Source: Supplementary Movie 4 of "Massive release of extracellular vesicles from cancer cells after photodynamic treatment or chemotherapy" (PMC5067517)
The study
The authors treat human prostate cancer cells (PC-3) with photodynamic therapy (the photosensitizer Foscan, then light) or with doxorubicin, and measure the extracellular vesicles found in the medium.

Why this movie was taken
It shows representative recordings from nanoparticle tracking analysis (NanoSight LM10), which counts and sizes particles from their Brownian motion. No cells are filmed, only their conditioned medium. Cell membranes had been stained with PKH 26; cells were incubated 2 h with Foscan (0.02 to 10 µM), kept overnight, then exposed to 470 nm light for 5 s. Medium was collected 1 h later. A 532 nm laser and a 565 nm high-pass filter are used so that only PKH-labelled events are analysed; they appear as bright spots on grey. One field at a time: clips follow one another, with the condition printed at lower left, from "FOSCAN 0.02 µM" (first frame) to "starvation 1h" (last frame, control without PDT). Real time; no clock or scale bar is seen in the two frames checked.

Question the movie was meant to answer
How does the number of PKH-labelled particles in the medium compare between Foscan concentrations and the control?

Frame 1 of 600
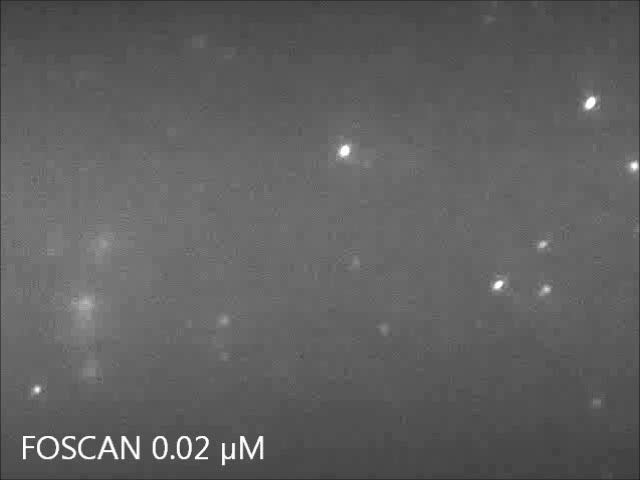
The particles here are most likely extracellular vesicles released by PC-3 prostate cancer cells, diffusing in medium collected an hour after illumination. PKH26 is a lipid dye that inserts into cell membranes, so a vesicle that buds from the stained surface, or leaves through the endosomal route, carries dye away with it. Tumour cells normally shed such vesicles at a basal rate. Foscan is a hydrophobic photosensitizer that accumulates in membranes; light makes it generate singlet oxygen, which oxidises nearby lipids and proteins. In other cells, membrane injury and the calcium entry that follows loosen the cortical cytoskeleton and promote blebbing and shedding. The experiment asks whether a larger photosensitizer dose leaves more labelled vesicles in the medium.

At 0.02 µM, the lowest dose, labelled particles are sparse: about seven sharp spots, plus around ten dim or blurred ones that probably lie out of the focal plane. Brightness varies with dye load as well as focus, so it does not give size; that must come from Brownian motion, which one frame cannot show. The sparse field fits weak or near-basal release, but without the control it cannot be called either. PKH aggregates or membrane debris could also contribute to these spots.

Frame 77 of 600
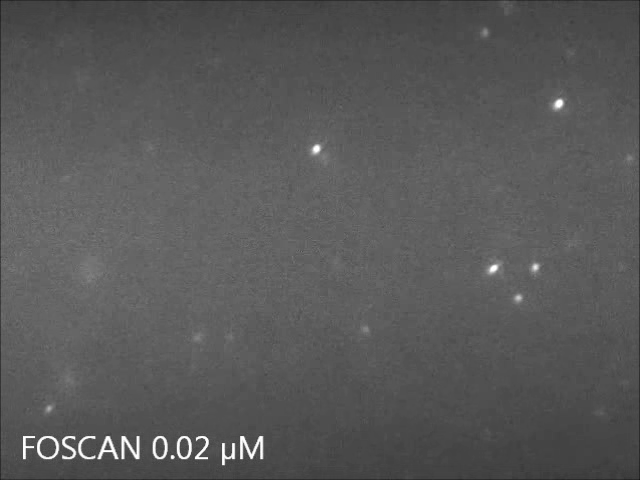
The vesicles are now showing the thermal motion that nanoparticle tracking relies on: water molecules strike each one at random, so smaller particles wander farther in a given time. The three neighbours that began as a loose triangle rearrange with unequal, zigzag steps, so they diffuse independently rather than as one aggregate. Many other particles also shift the same way, a sign of slow drift in the chamber. That drift must be subtracted before displacements can give size.

The population stays sparse, with about six clear spots, nearly all of them the original particles. The particle at the edge of the field fades, and the hazy ones opposite it weaken, while most bright neighbours persist. This probably reflects diffusion in depth, although some bleaching of PKH26 is possible. No cells are present to shed more vesicles, so these fluctuations are not release; a change in release can only appear between conditions.

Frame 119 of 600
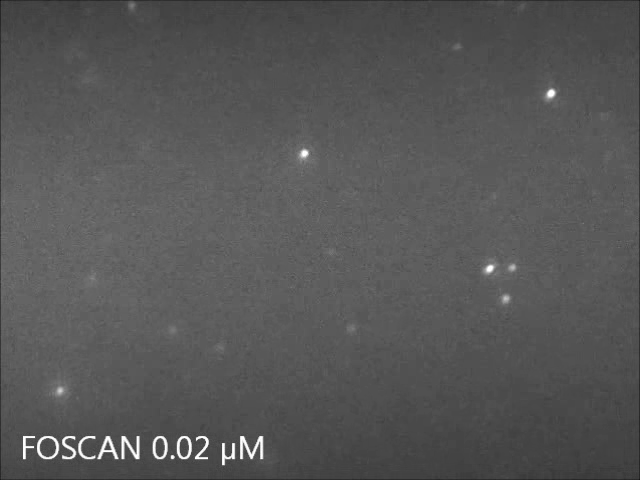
The vesicles in the 0.02 µM medium keep diffusing, and differences in mobility are starting to show. In the group of three, the brightest particle barely moves overall, while its fainter upper neighbour wanders toward it and roughly halves the gap. Several other faint particles also travel farther than the brightest ones. Smaller vesicles diffuse faster and carry less membrane for PKH26, so size could link dimness with mobility, but a few particles, focus differences and slow drift make this only a guess. The narrowing gap is not evidence of binding: the two stay separate, and random walks often bring neighbours together.

Near the opposite edge, a particle that had dimmed brightens again as the haze beside it disappears. It probably moved back into focus while the haze left, or the two now overlap; fusion cannot be inferred. Its recovery shows that focus can dominate the brightness of one particle. Modest bleaching of PKH26 probably adds to this, because the two brightest isolated particles lose light steadily and the background has fallen by about a tenth since the clip began. About six clear particles remain, so the estimate of sparse labelled material at this dose holds.

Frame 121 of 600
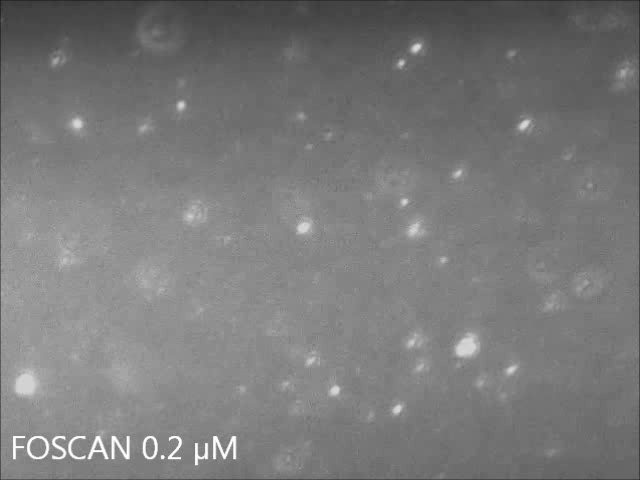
PC-3 cells given ten times more Foscan appear to have left far more labelled membrane in their medium. This is a different sample, now 0.2 µM, so the abrupt change compares two doses and does not show vesicles being released. About 30 distinct particles replace the previous six to eight, and roughly 20 more are dim, hazy or ringed and probably lie above or below focus. More photosensitizer in the membranes should yield more singlet oxygen under the same light, and the resulting lipid damage and calcium entry could drive extra budding within the hour before collection.

Two particles are much larger and brighter than the rest. They may be big blebs, cell fragments or clumped vesicles, though saturation exaggerates their size. Their cores flatten at a lower grey level than the brightest 0.02 µM particles did, so brightness is scaled differently in the two clips. The brighter background could therefore reflect gain as well as out-of-focus vesicles, free dye or Foscan's own red fluorescence. A scaling difference could also change how many dim particles are seen. One field per dose and no control yet keep the dose effect provisional.

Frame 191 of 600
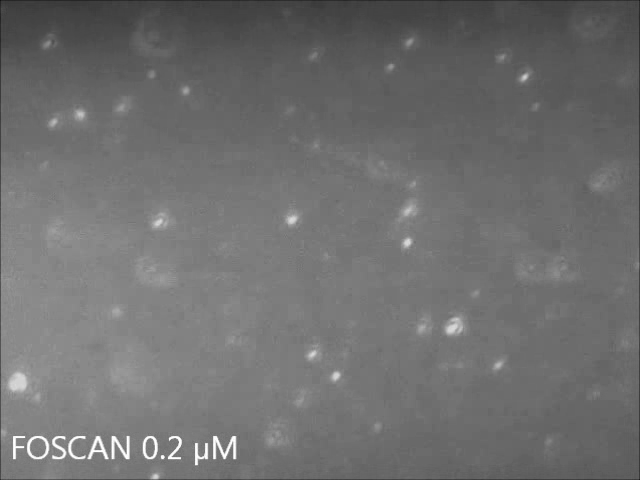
The 0.2 µM medium keeps a much richer load of labelled vesicles than 0.02 µM: about 25 of the opening 30 distinct particles are matched now, as some leave the focal plane and others enter it. The fainter ones thin out by about a third. The persistence of the rest strengthens the contrast with the lowest dose, although it is still the same sample rather than an independent measurement.

A large particle loses its saturated core and develops a patterned, ringed image. It probably moved out of focus, though bleaching of PKH26 may contribute; the other large particle stays compact and bright. The pattern should not be read as a vesicle breaking up. A faint spot emerging beside the large particle is not good evidence of budding either, because a similar spot was near it before being lost in its glare.

In the central group, a small particle overlaps a hazier one, briefly reappears on its other side and then becomes hard to resolve again. Passing at different depths explains this without fusion. The background dims modestly, as it did at 0.02 µM, perhaps through bleaching of free dye or Foscan, loss of out-of-focus bodies, or a change in illumination.

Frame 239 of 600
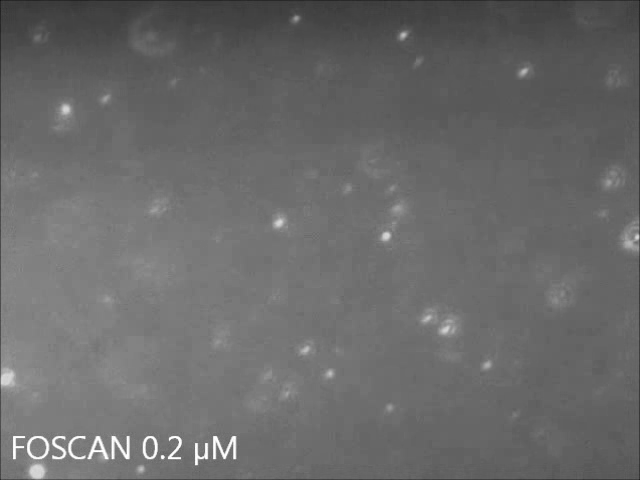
The 0.2 µM medium carries more than the two large labelled bodies first noted: a ringed one comes into view at one edge, and a compact, bright one at another, while the original bright one nears the edge opposite the ringed newcomer. Slow drift, with many particles shifting the same way, probably helps bring in this material. The lowest-dose field showed nothing comparable, so stronger photodamage may release large blebs or cell fragments as well as small vesicles, although clumps remain possible.

The large particle that lost its bright core keeps its patterned image without shedding pieces, which supports defocus over breakup. Its smaller neighbour sharpens and closes part of the gap by moving against the drift, but both stay resolvable, so binding is not shown. Two hazy particles nearby give way to one ringed haze; one probably left the visible depth, though overlap is possible, and fusion cannot be inferred. About 20 distinct particles remain, down from the opening 30. The dose contrast holds, but the count depends on when in a clip it is taken, because focus exchange and probably some bleaching thin out the visible spots.

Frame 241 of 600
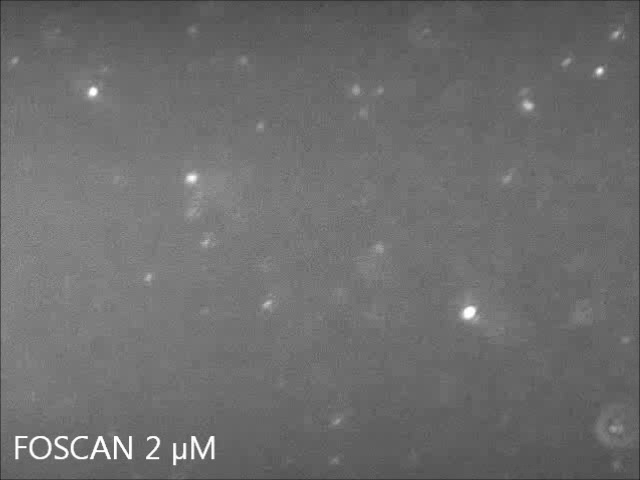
PC-3 cells given another tenfold increase in Foscan do not appear to have left more labelled vesicles, and may have left fewer. This is a new sample, now 2 µM. Its medium opens with about 18 distinct particles, against about 30 when the 0.2 µM clip opened and about 20 when it ended, and still well above the six to eight at 0.02 µM. Vesicle output may level off or fall once photodamage is strong: the 5 s light dose, local oxygen or Foscan uptake could become limiting, and badly injured cells may lose the capacity to bud. Different sample dilution could also hide a real rise.

The mix differs too. Most particles are small and dim, one is strikingly bright and a few others stand out, and ringed or hazy bodies are fewer, so large fragments do not simply increase with dose, although one field samples them poorly. The background is no brighter despite ten times more Foscan. That says little about Foscan fluorescence, because brightness is scaled differently here: bright cores reach a higher grey ceiling than in the 0.2 µM clip.

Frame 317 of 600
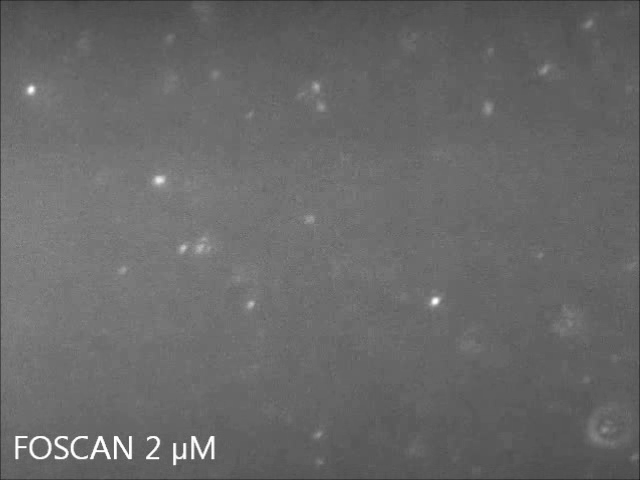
The 2 µM medium now shows about 15 distinct labelled particles and a handful of fainter ones, slightly fewer than at its start, while their identities turn over. That is about three-fifths of the 0.2 µM count at a similar point in its clip, so the lower number is not a quirk of one instant. A shared drift carries most of them the same way; the ringed body lags well behind and holds its pattern, perhaps because it lies near a chamber wall where flow is slow. Two particles on the upstream side of the field fade out while faint ones appear elsewhere, which fits exchange through the focal depth.

The brightest particle steadily loses its saturated core. Defocus or PKH26 bleaching could explain this, but other bright particles dim less, so uniform bleaching is unlikely to be the whole cause. A faint spot beside it comes and goes, probably a passing vesicle rather than a shed fragment. In the central trio, two members separate, then approach again, as independent random walks predict; neither this nor the newly adjacent small and hazy particles shows binding.

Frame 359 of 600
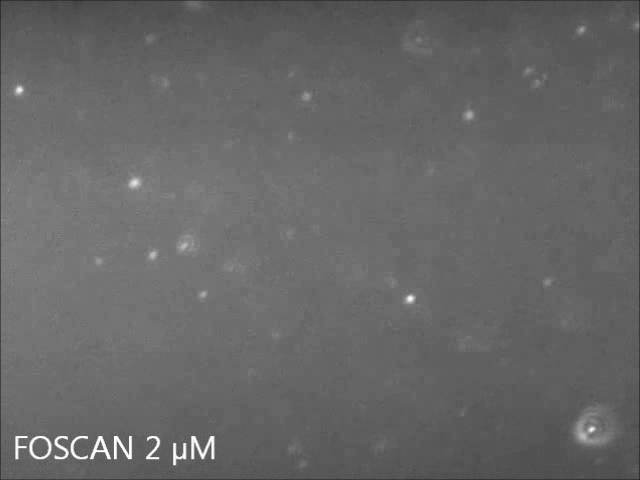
The labelled vesicles in the 2 µM medium keep diffusing while drift carries most of them the same way. About 15 remain distinct, with several fainter ones near the detection limit. That is about two-thirds of the number at the end of the 0.2 µM clip, so output looks no higher at this dose and probably lower.

The large ringed body near the edge of the field gains a sharp, bright core as its halo tightens, so it is probably moving toward focus. Most other long-lived particles have dimmed since the clip began, and the background has fallen a little, so modest bleaching probably acts alongside focus. The body now also drifts at a rate within the range of the others, which weakens my earlier suggestion that slow flow at a wall holds it back. On the opposite side, a haze resolves into a second ringed body: large blebs, fragments or clumps are present at this dose too, more than the first 2 µM view suggested.

One of three close neighbours wanders well away, which favours independent particles. Elsewhere, a single spot resolves into two; a faint companion appeared beside it earlier, so fission need not be involved.

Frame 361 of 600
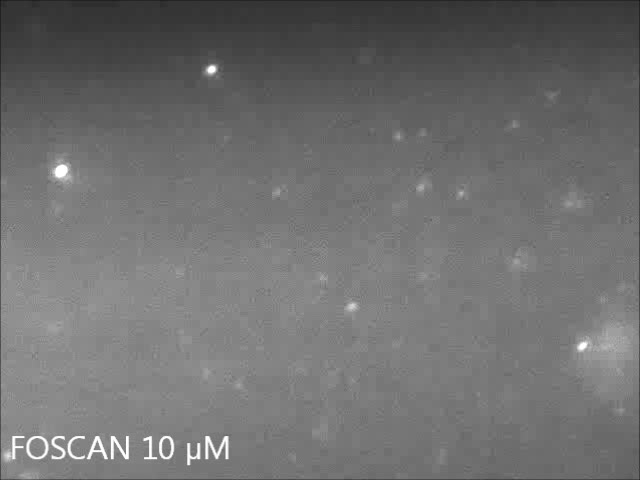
PC-3 cells given five times more Foscan appear to have left fewer labelled vesicles rather than more. This is a new sample, now 10 µM, with about ten distinct particles and several faint ones. That is below the 18 that opened the 2 µM clip and close to the ten or so that opened the 0.02 µM clip at the same contrast. Release may therefore pass a maximum and fall. Foscan aggregation could limit singlet oxygen yield at this dose, and severely damaged cells may die without budding more. Oxidation of PKH26 could also leave some vesicles too dim to count.

Three particles are intensely bright and one lies beside a broad haze, probably a large body out of focus; blebs, fragments or clumps remain possible. Most others are dim. The background is brighter over much of the field but uneven, so free dye, Foscan or out-of-focus vesicles may contribute alongside uneven illumination, and it may hide weak particles. The control is still needed to establish basal release.

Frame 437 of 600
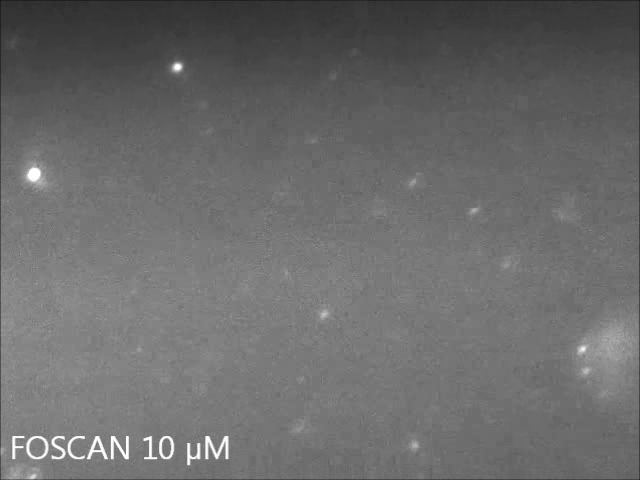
The 10 µM medium now shows fewer clearly resolved vesicles: about ten, with roughly a dozen faint or hazy bodies, as several upstream ones fade. Focal exchange probably explains much of the loss, since every earlier clip also lost faint particles as it ran. The count stays close to that at 0.02 µM, so release may fall at the highest dose, perhaps because cells die before they can bud, or because oxidised PKH26 leaves vesicles too dim to count.

Two very bright bodies and a dimmer one travel together by similar distances, which means flow rather than Brownian motion. The broad haze and the bright particle beside it hardly move, so they may sit where flow is slower or be held at a surface. A second particle sharpens at the haze's edge and moves toward the first; passing into focus explains it without shedding. Elsewhere, another particle brightens quickly, then gradually dims. The largest body stays saturated, which could hide bleaching, but its unsaturated rim also keeps its brightness, so strong uniform bleaching is unlikely.

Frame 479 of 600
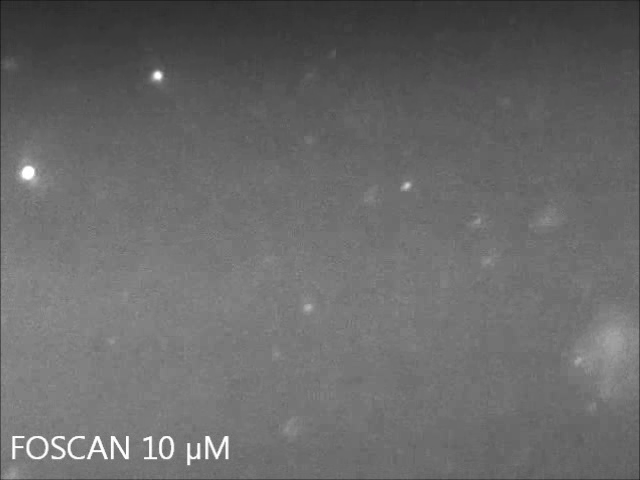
The 10 µM medium shows fewer resolvable labelled vesicles again: about five sharp spots and roughly a dozen faint or hazy ones. That is close to the 0.02 µM field, so release at the highest dose still looks no greater than at the lowest. Vesicles in a closed sample are unlikely to vanish this quickly. Some have probably left focus, as the spot near the lower edge did abruptly, while bleaching of PKH26 may dim others. Bleaching is not uniform, because a mid-field particle sharpens and the two brightest bodies keep their light, including their unsaturated rims. The 0.02, 0.2 and 2 µM clips also lost spots as they ran, so this decline is not special to 10 µM.

At the edge of the broad haze, two spots give way early to one between them, which later looks briefly double and dims. Overlap, or loss of one from focus, explains this without fusion. The largest body now drifts much less than its bright neighbour, so flow probably differs with depth.

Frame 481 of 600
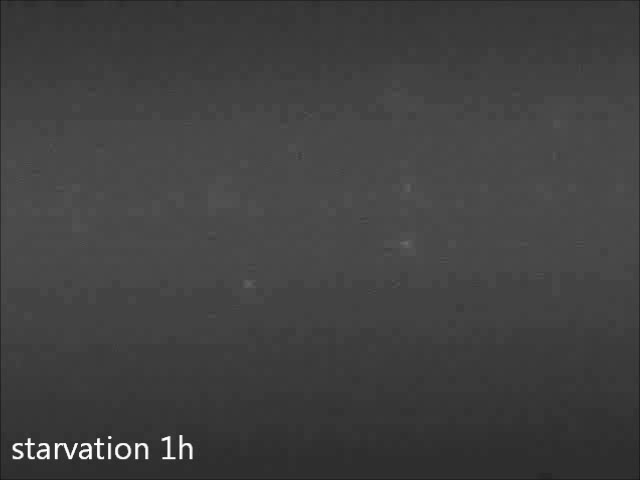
PC-3 cells that received no photodynamic treatment appear to have released very little labelled membrane in an hour. This is the control sample, so the abrupt change is a comparison between media, not a loss of vesicles. Only two or three faint spots and a few dim hazes stand out, with no saturated or ringed bodies, although coarse compression at this clip's start may hide dim vesicles. "Starvation" probably means serum-free medium, which would limit vesicles brought in with serum but could itself alter shedding.

Against this baseline, even 0.02 µM, with about six or seven sharp spots that are several times stronger in contrast than any here, probably exceeds basal release, so my earlier near-basal reading now looks less likely. The 10 µM medium also carries more than the control, especially large bodies, which supports blebbing or fragmentation after photodamage. The darker background fits less free dye, out-of-focus membrane or Foscan fluorescence, but lower camera gain could also darken it and hide particles. The contrast needs later control frames.

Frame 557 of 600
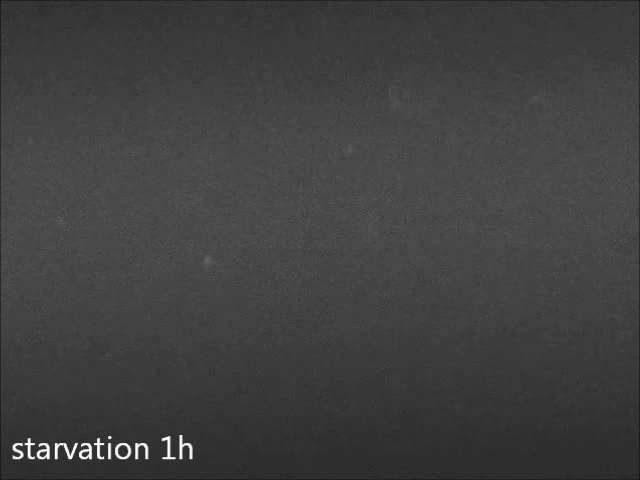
Untreated PC-3 cells appear to leave few detectable labelled vesicles in their medium, as expected if basal shedding is slow without photodamage. Three clear spots remain once the early compression lifts, and two by the end, so compression alone does not explain the low count. The lower member of the neighbouring pair disappears while the other two persist, which suggests loss from focus rather than uniform bleaching. The surviving pair drifts the same way but by unequal distances, consistent with flow plus Brownian motion.

A dim haze holds its place while the sharp particles drift; it may be a defocused particle on a surface or an optical artefact. The background stays flat here, unlike the slow fall in every treated clip, which fits a sample with little free dye to bleach.

The control stays below every treated sample, supporting treatment-induced release. If its darker background came entirely from lower gain, a cut-off lowered in proportion would still find about two particles here against about eleven at 0.02 µM. Greater dilution or an unrepresentative field could still contribute, and this control cannot separate Foscan or light alone from their combination.

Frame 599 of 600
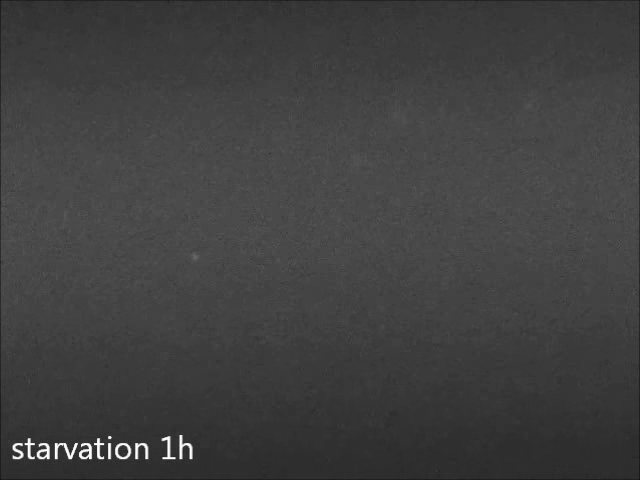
The medium from untreated PC-3 cells ends with a single clear vesicle and a few hazes at the detection limit, so detectable basal release stays very low. The dimmer of the last pair first moves with its brighter partner, then turns back against that direction and fades to a faint haze, while the brighter one drifts a little, nearly stalls and stays sharp. Their parting shows that random thermal motion now outweighs any shared flow. The dimmer one probably left focus, although bleaching of a small PKH26 load is possible.

Across the movie, labelled particles are fewest in the control, few at 0.02 µM, most numerous at 0.2 µM, about two-thirds of that at 2 µM, and back near the 0.02 µM level at 10 µM. Visible particles thin out within every clip, so these comparisons are fairest at matching points. Photodynamic damage therefore probably increases release, but with a peak at an intermediate dose rather than in proportion to Foscan. Single fields, unknown gain and dilution, and losses from focus leave the size of this effect, and any fall at the highest dose, unsettled.

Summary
PC-3 cells shed membrane vesicles that carry PKH26 into the medium. Foscan in illuminated membranes generates singlet oxygen; membrane injury and calcium entry probably then promote shedding, as raised calcium does in red cells (PMC2739839). The movie shows only the collected medium, so changes within a clip are Brownian motion, drift, focus exchange and probably some bleaching, and only differences between clips bear on release.

At 0.02 µM (frames 1–119) six to ten distinct particles diffused independently. At 0.2 µM (121–239) about 30 distinct particles fell to about 20, with large saturated or ringed bodies. At 2 µM (241–359) about 18 fell to about 15, most of them dim, with some ringed bodies. At 10 µM (361–479) about ten fell to five or six sharp spots plus roughly a dozen faint or hazy ones, while very bright bodies remained. Untreated medium (481–599) held three faint but clear particles at most and ended with one. No budding, fusion or breakup was demonstrated; focus and overlap explain the apparent cases.

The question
Every Foscan-treated medium held more detectable labelled particles than the control, but the number did not rise in proportion to dose. Judged at one contrast cut-off, it was low at 0.02 µM (about eight; frame 1), highest at 0.2 µM (about 25; frame 191), roughly three-fifths of that at 2 µM (about 15; frames 317 and 359), and close to the lowest dose at 10 µM (about nine; frames 361 and 479). The control's one to three spots (frames 557 and 599) were too faint to pass that cut-off. The movie answers the question partly. The control lies clearly below every treated sample shown, and gain alone is unlikely to explain its margin below 0.02 µM. The fall from 0.2 to 10 µM is consistent across cut-offs but rests on one field per condition. Brightness scaling is not matched: bright cores flatten at a lower grey level at 0.2 µM than in the other treated clips. Dilution is unknown, and Foscan and light are not tested separately.

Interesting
1. Large saturated, ringed or hazy bodies are prominent at 0.2–10 µM, but no bright or ringed ones appear in the control. Photodamaged cells may release blebs or apoptotic fragments as well as small vesicles; the study's movie of PKH-stained cells an hour after light shows bubble-like protrusions and bright bodies near the cells. Their presence is fairly certain; their identity is not, since clumps or PKH26 dye particles (PMC12087298) could look similar. Cryo-electron microscopy, annexin V labelling, size filtration and a dye-only sample could distinguish them.

2. Detectable release appears to peak near 0.2 µM and fall at higher doses. Light or oxygen may become limiting, Foscan may aggregate, dying cells may stop budding, or oxidised PKH26 may hide vesicles. Confidence is moderate for the lack of proportionality and low for the fall and its cause. Replicate counts at fixed gain, normalised to cell number, could be combined with scatter-mode counts, viability, Foscan uptake and calcium-chelation tests.

3. Visible particles decline within every clip, not only at 10 µM, and the background falls in all four treated clips but not in the control. The study's doxorubicin clips, with no Foscan, decline in the same way, so damage by Foscan carried on vesicles is not needed. Loss from focus and bleaching of PKH26, a known problem in fluorescence particle tracking (PMC10419144), probably combine. Counts over time at several laser powers, with fresh sample flowing through, would separate them.

